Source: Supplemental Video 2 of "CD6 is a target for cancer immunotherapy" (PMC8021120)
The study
The authors culture human cancer cell lines with human peripheral blood mononuclear cells (PBMCs) and test how antibodies, including UMCD6 (mouse antibody against human CD6, a lymphocyte surface protein), affect the interaction.

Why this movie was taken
It compares four antibodies on NCI-H460 human lung carcinoma cells. Panels, left to right: α-vWF (control IgG that binds neither cell type), nivolumab and pembrolizumab (both anti-PD-1), UMCD6. PBMCs from healthy donors were incubated with antibody (10 µg/mL) for 1 h, then added at about 22 h. Red: mKate2 in tumour cell nuclei. Green: caspase-3/7 reagent, marking dying cells. PBMCs carry no mKate2. IncuCyte phase and fluorescence images; plots below show green (left) and red (right) counts per image against scan number, one scan every 0.5 h, n=24. Each panel has a scale bar and clock, too small to read here. The paper's text links its videos to breast cancer cells, but the label on this file says NCI-H460.

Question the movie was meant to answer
How do tumour cell number and caspase signal change over time under each antibody, and do the four conditions differ?

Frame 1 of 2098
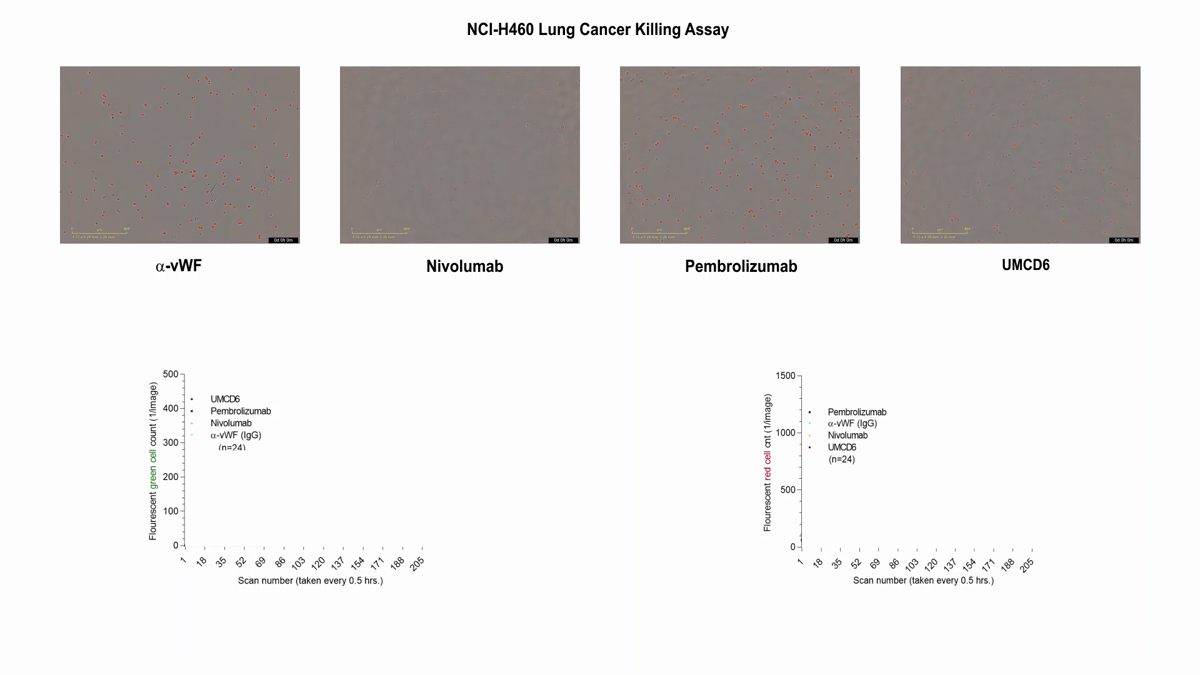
The system is a contest between dividing NCI-H460 lung carcinoma cells and human immune cells that have not yet been added. PBMCs include T cells and NK cells, which in other work kill targets by delivering perforin and granzymes or by engaging death receptors; both routes can activate caspases-3 and -7. Tumour cells can restrain T cells through PD-L1 binding to PD-1, the contact nivolumab and pembrolizumab block. CD6, on T cells and some NK cells, binds CD166 and CD318, which many carcinomas carry; UMCD6 tests whether targeting CD6 changes killing. Falling mKate2 counts would report tumour cell loss or slower growth, while the caspase reagent reports apoptosis but could also mark dying PBMCs.

Now the tumour cells are alone and at low density: the legible clock reads zero, and mKate2 nuclei lie scattered, mostly single, in the α-vWF and pembrolizumab wells, with the first plotted counts at roughly 100 or fewer per image. No caspase signal is evident, so there is little sign of apoptosis before immune attack. Nuclei are faint under UMCD6 and not discernible under nivolumab, probably from poor focus, since no antibody-treated PBMCs are present to have removed them. These 22 hours give each well its own growth baseline.

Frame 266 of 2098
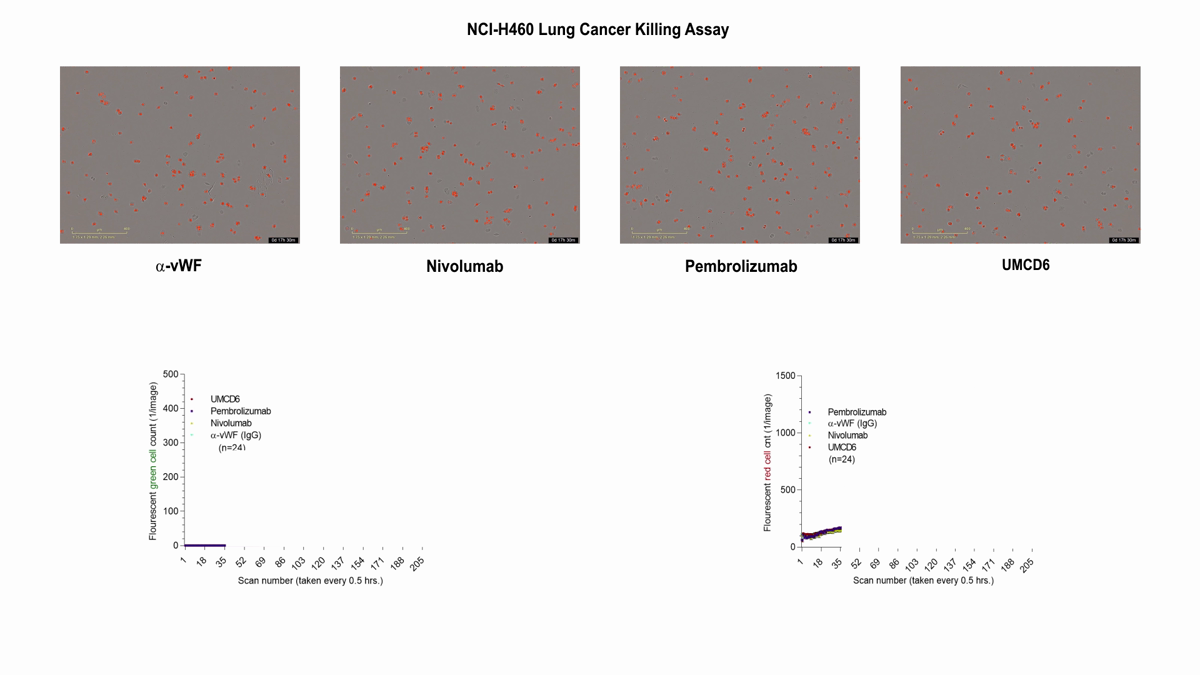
The tumour cells have settled and begun to divide, still free of immune attack: the clock reads 17 h 30 min, before PBMCs go in. Mean mKate2 counts hold near 80-115 per image for about 5 h, rise fairly quickly until about 10 h, then climb more slowly to about 145-170. The early hold probably reflects cells attaching, spreading and re-entering the cycle after plating. The quick rise is partly faster than division would allow, so nuclei that flatten and brighten as cells spread are probably also being detected better. The slower climb implies a doubling time of roughly 25-30 h. More nuclei now sit in pairs and small clusters, as expected when daughters stay close together.

Caspase counts remain at essentially zero in every condition, so little apoptosis offsets this division. The four growth curves nearly overlap, giving similar starting points for the comparison; the UMCD6 field looks somewhat sparser, but no treatment can explain that yet. Nuclei are now clear under nivolumab and UMCD6, supporting poor focus, rather than missing cells, as the reason they were hard to see earlier.

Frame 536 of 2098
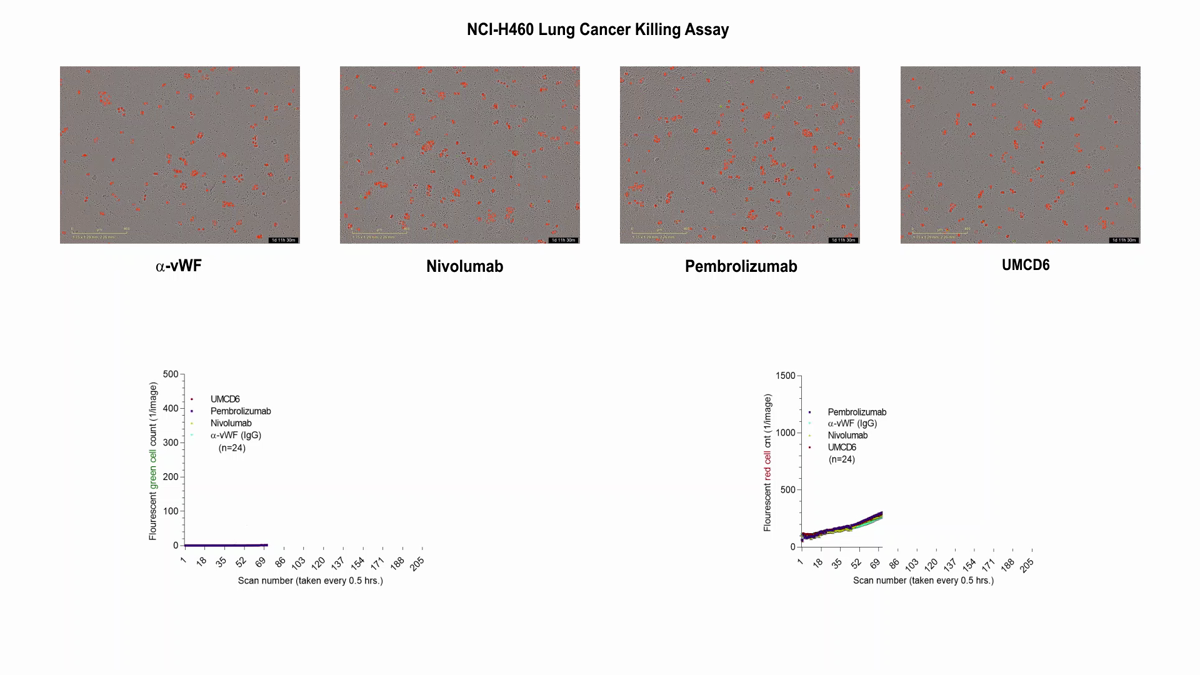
The PBMCs have joined the tumour cells, but about 13 hours of contact has not yet slowed tumour growth under any antibody. Their arrival shows as a fine granular texture between the tumour nuclei in all four fields from 22 h. By 35 h 30 min mean mKate2 counts have risen from about 145-170 to roughly 250-300 per image, a doubling time near 20 h, and daughter nuclei fill out small clusters.

Growth steepens around the time of addition. Compounding division alone would keep the doubling time constant, yet it shortens from roughly 25-30 h, so fresh medium, recovery from plating or altered cell detection probably contributes; it is not evidence of immune stimulation.

Caspase counts stay close to zero, so apoptosis is rare among both tumour cells and PBMCs. Resting T cells often need a day or more to activate and arm, so this probably reflects a delay before killing. The growth curves fan out slightly, with α-vWF on the low side, so neither PD-1 blockade nor UMCD6 shows an advantage yet.

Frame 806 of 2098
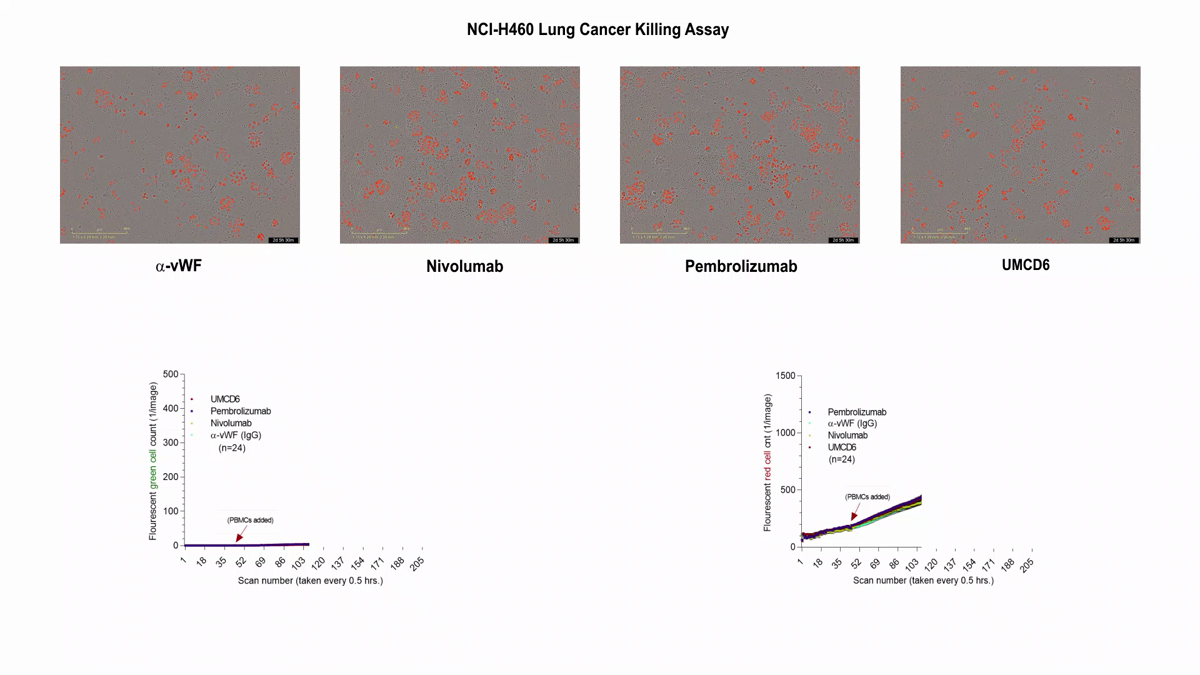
The tumour cells keep outgrowing whatever killing the PBMCs manage, about 31 hours into contact, though their relative growth is slowing. By 53 h 30 min mean mKate2 counts have risen from about 250-300 to roughly 370-450 per image. The rise is nearly linear rather than compounding, so the doubling time has stretched from near 20 h to about 30 h. Daughters staying together have enlarged the colonies, most obviously under pembrolizumab and nivolumab. Crowding inside colonies, medium use, touching nuclei counted as one, or mild immune restraint could each contribute; because all four conditions slow alike, no antibody effect is needed to explain it.

Caspase counts have barely lifted, to perhaps a few per image, far too few to account for the slowing unless dying cells go undetected. They could be tumour cells or PBMCs. The growth curves remain a narrow band, with nivolumab and α-vWF along its lower edge, so UMCD6 still shows no clear advantage.

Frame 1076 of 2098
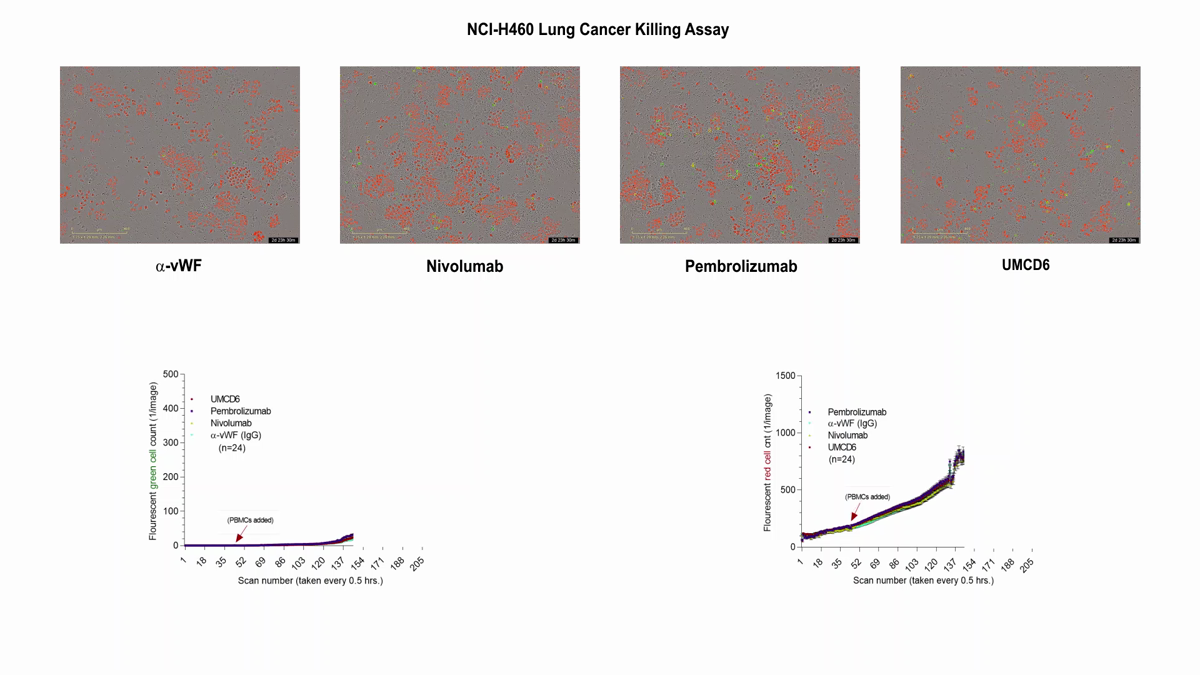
Apoptosis is now starting in the co-culture, roughly 38-40 hours after PBMC addition, but tumour division still far outpaces it. Caspase counts turn upward near scan 120 and reach about 15-30 per image by 71 h 30 min, only a few percent of the mKate2 count. The delay fits T cells needing time to activate and arm, though crowding, spent medium or dying PBMCs could also contribute.

Caspase-positive spots accumulate around and within colonies, clearly under pembrolizumab, nivolumab and UMCD6 and less under α-vWF. The mean curves begin to order the same way, with pembrolizumab near 30, UMCD6 near 20 and α-vWF near 15, but these are small differences beside hundreds of living tumour cells, and tumour numbers do not yet diverge.

Mean mKate2 counts climb to about 540-610 by 65 h, and growth quickens again, to a doubling time near 25 h from just after 53 h, in all conditions; this weakens crowding or immune restraint as the reason for the earlier slowing. Colonies are enlarging and merging. A one-scan spike near 66 h and a step near 68-70 h to roughly 750-850 probably reflect a change in focus or nuclear detection, because the plotted mean jumps by about a third while the nuclei in these fields increase only about a tenth.

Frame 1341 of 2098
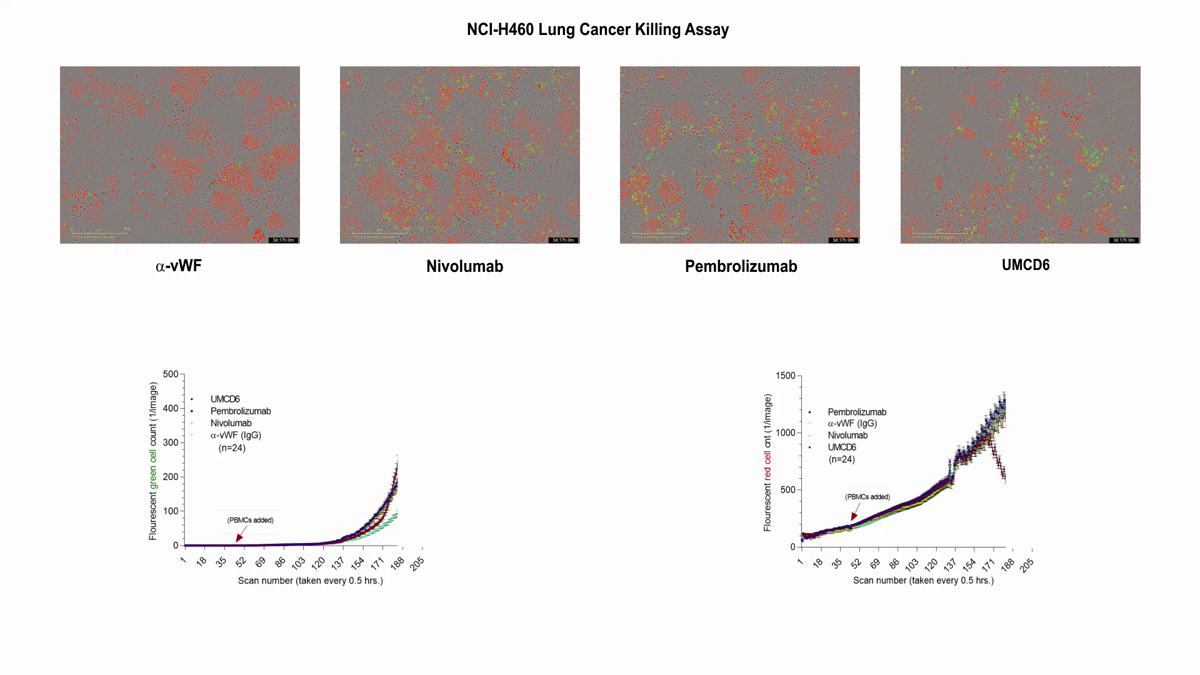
Tumour cells are now dying faster than they divide under UMCD6, while the other three conditions keep growing. Mean mKate2 counts under UMCD6 reach roughly 930-970 per image, turn down at about 83 h (some 61 h after PBMC addition), and fall to about 600-650 by 89 h; the others climb to roughly 1100-1280. Caspase-positive cells now crowd the colonies in the UMCD6 field where mKate2 nuclei are thinning.

Caspase counts separate in a different order. Until about 86 h the PD-1 antibodies lead, UMCD6 lies between them and control, and UMCD6 accelerates past them only near 88-89 h. By this frame α-vWF reaches only about 80-90 per image, the PD-1 antibodies about 140-180, and UMCD6 roughly 200. Thus PD-1 blockade raises apoptosis first without visibly checking tumour number; deaths may be replaced by division or include PBMCs.

Tumour loss under UMCD6 therefore starts before its caspase count becomes exceptional, and about 300 nuclei vanish while caspase counts gain little more than 100. Some dying cells probably lyse, detach or lose mKate2 without being counted as caspase-positive. In other work UMCD6 strips CD6 from lymphocytes within hours and raises NKG2D and perforin in NK cells (PMC10821976), so killing may be passing a threshold here.

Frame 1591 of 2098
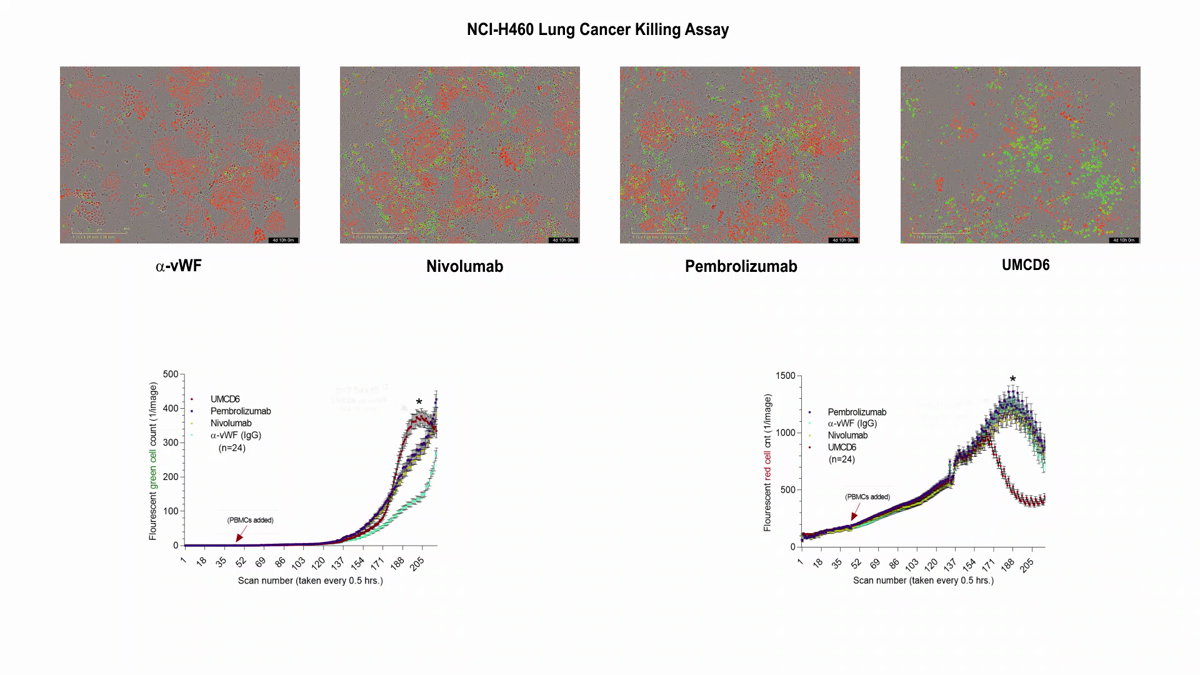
UMCD6-treated co-cultures finish their main phase of tumour killing, while the other three pass from growth into a slower decline. Under UMCD6, mean mKate2 counts fall from about 600-650 at 89 h to roughly 400 by 98-100 h, then level off; caspase counts peak near 370 and slip to about 340. In its field, former colonies are mostly caspase-positive clusters with scattered mKate2 survivors. Caspase signal there lies on former colony ground about 1.5 times as often as chance, and mKate2 area beside it falls to about half, so many of these dying cells are probably tumour cells. Accessible targets may be running out, leaving resistant or poorly contacted cells, or division now balances death.

The other conditions peak at about 1150-1300 near 94 h and drop to roughly 700-900 by the last scan, α-vWF lowest. Because the control declines too, crowding, exhausted medium or late donor-mismatch killing could explain it; PD-1 blockade lowers tumour number no further than control, despite more caspase signal. In the PD-1 fields that signal is scarcely concentrated on colonies, and tumour nuclei beside it keep increasing to about 100 h. Caspase counts jump late, to about 420 with pembrolizumab, 380 with nivolumab and 270 with α-vWF, so final caspase height alone is a poor measure of antibody-driven killing. UMCD6's distinction is its earlier, deeper tumour loss.

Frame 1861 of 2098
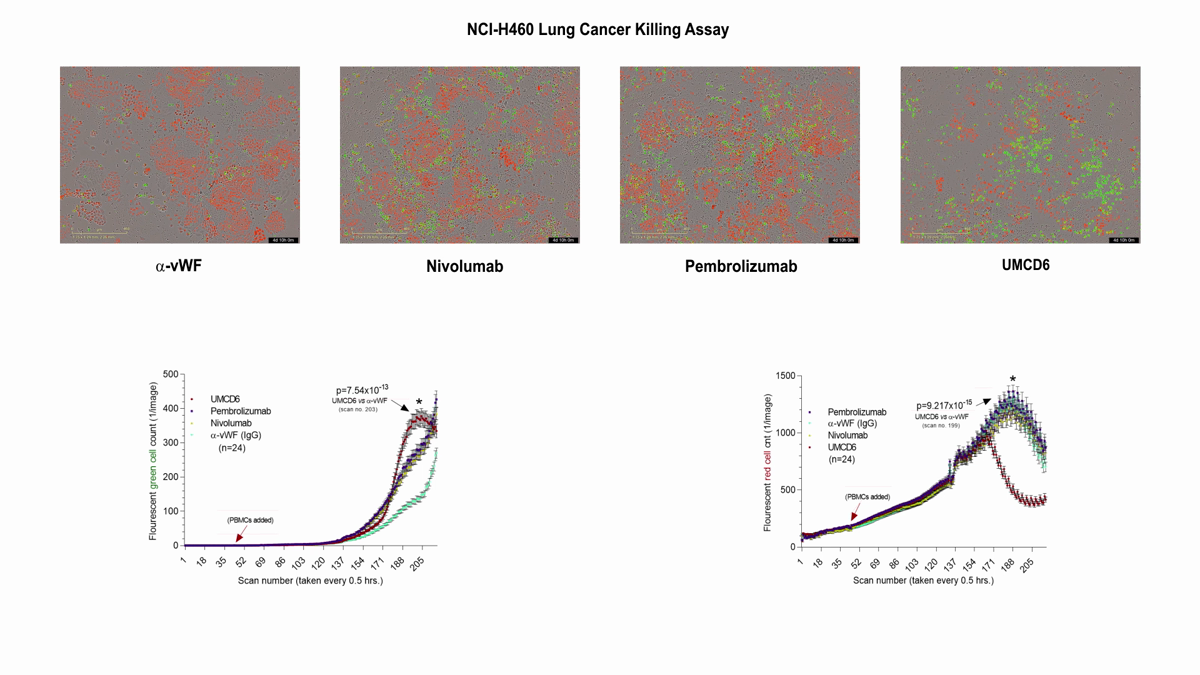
The cultures do not advance here: the clock stays at 4 d 10 h (106 h), and the cells and curves are held at their final state, so nothing new can be said about late killing or regrowth.

What is added is a test of UMCD6 against α-vWF, p=7.54×10⁻¹³ for caspase counts (scan 203, about 101 h) and p=9.217×10⁻¹⁵ for mKate2 counts. The mKate2 label names scan 199 (about 99 h), although its asterisk stands near scan 188 (about 94 h). UMCD6 co-cultures hold about 400 tumour nuclei per image at scan 199, or 500 at scan 188, against roughly 1000 or more in control at either time; at scan 203 caspase counts are near 370 against about 140. Higher apoptosis and fewer tumour cells together support real tumour killing, probably by lymphocytes released from CD6 restraint, better than either count alone.

These times catch the caspase gap near its widest, before control death rises. No p value compares UMCD6 with the PD-1 antibodies, and if the 24 replicates share a donor, they do not show donor-to-donor consistency.

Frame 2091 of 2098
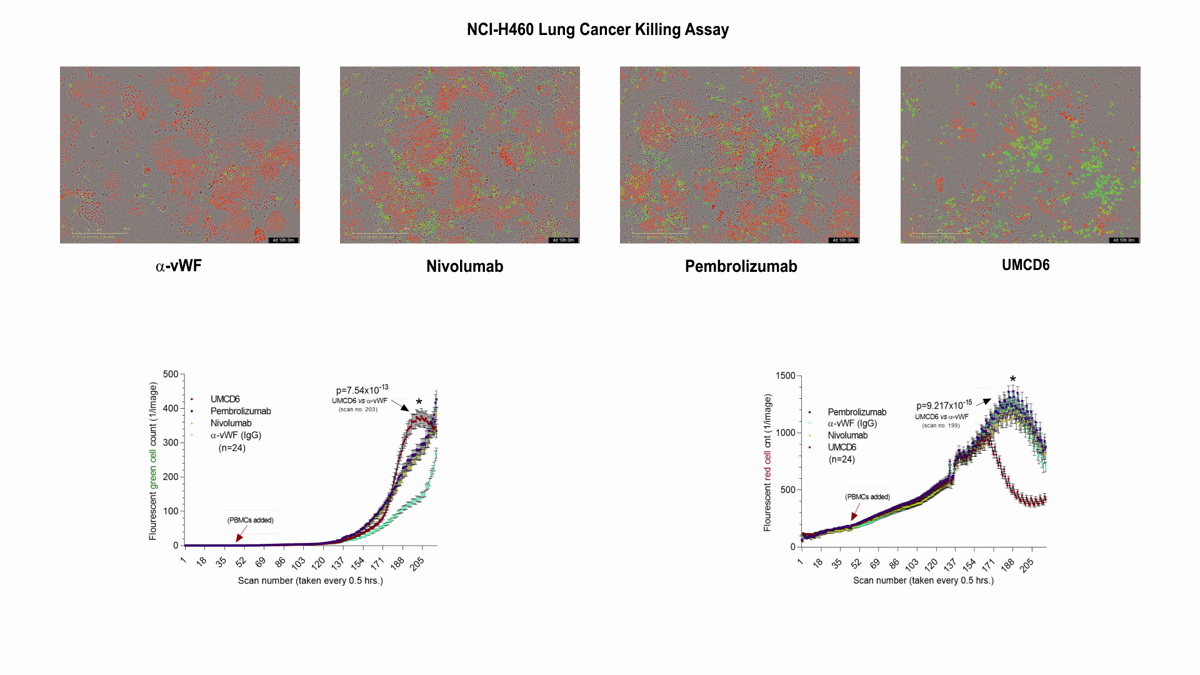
The co-cultures show no further change: the clock stays at 4 d 10 h (106 h), with cells and curves held at the last scan, so whether the remaining tumour cells under UMCD6 would die or regrow stays open.

This endpoint still separates two outcomes. Under UMCD6, scattered mKate2 survivors remain among caspase-positive clusters, at about 400 nuclei per image. Control and PD-1-treated wells keep broad colonies, despite ample caspase signal with nivolumab and pembrolizumab. Blocking PD-1 was therefore not enough to shrink the tumour population here, whereas engaging CD6 was; in other work NCI-H460 cells carry PD-L1 and blocking it does increase their lysis by NK cells (PMC10293349), so this need not hold in every setting.

Release of T or NK cells from CD6 restraint fits. In other work NCI-H460 cells carry abundant CD318 but no detectable CD6, and blocking CD6-CD318 contact, though not CD166, increases PBMC killing of CD318-positive lines (PMC12086168). A direct UMCD6 effect on the tumour cells is thus unlikely, but the movie does not identify the killers, and without an UMCD6-only well it cannot formally exclude a PBMC-independent effect.

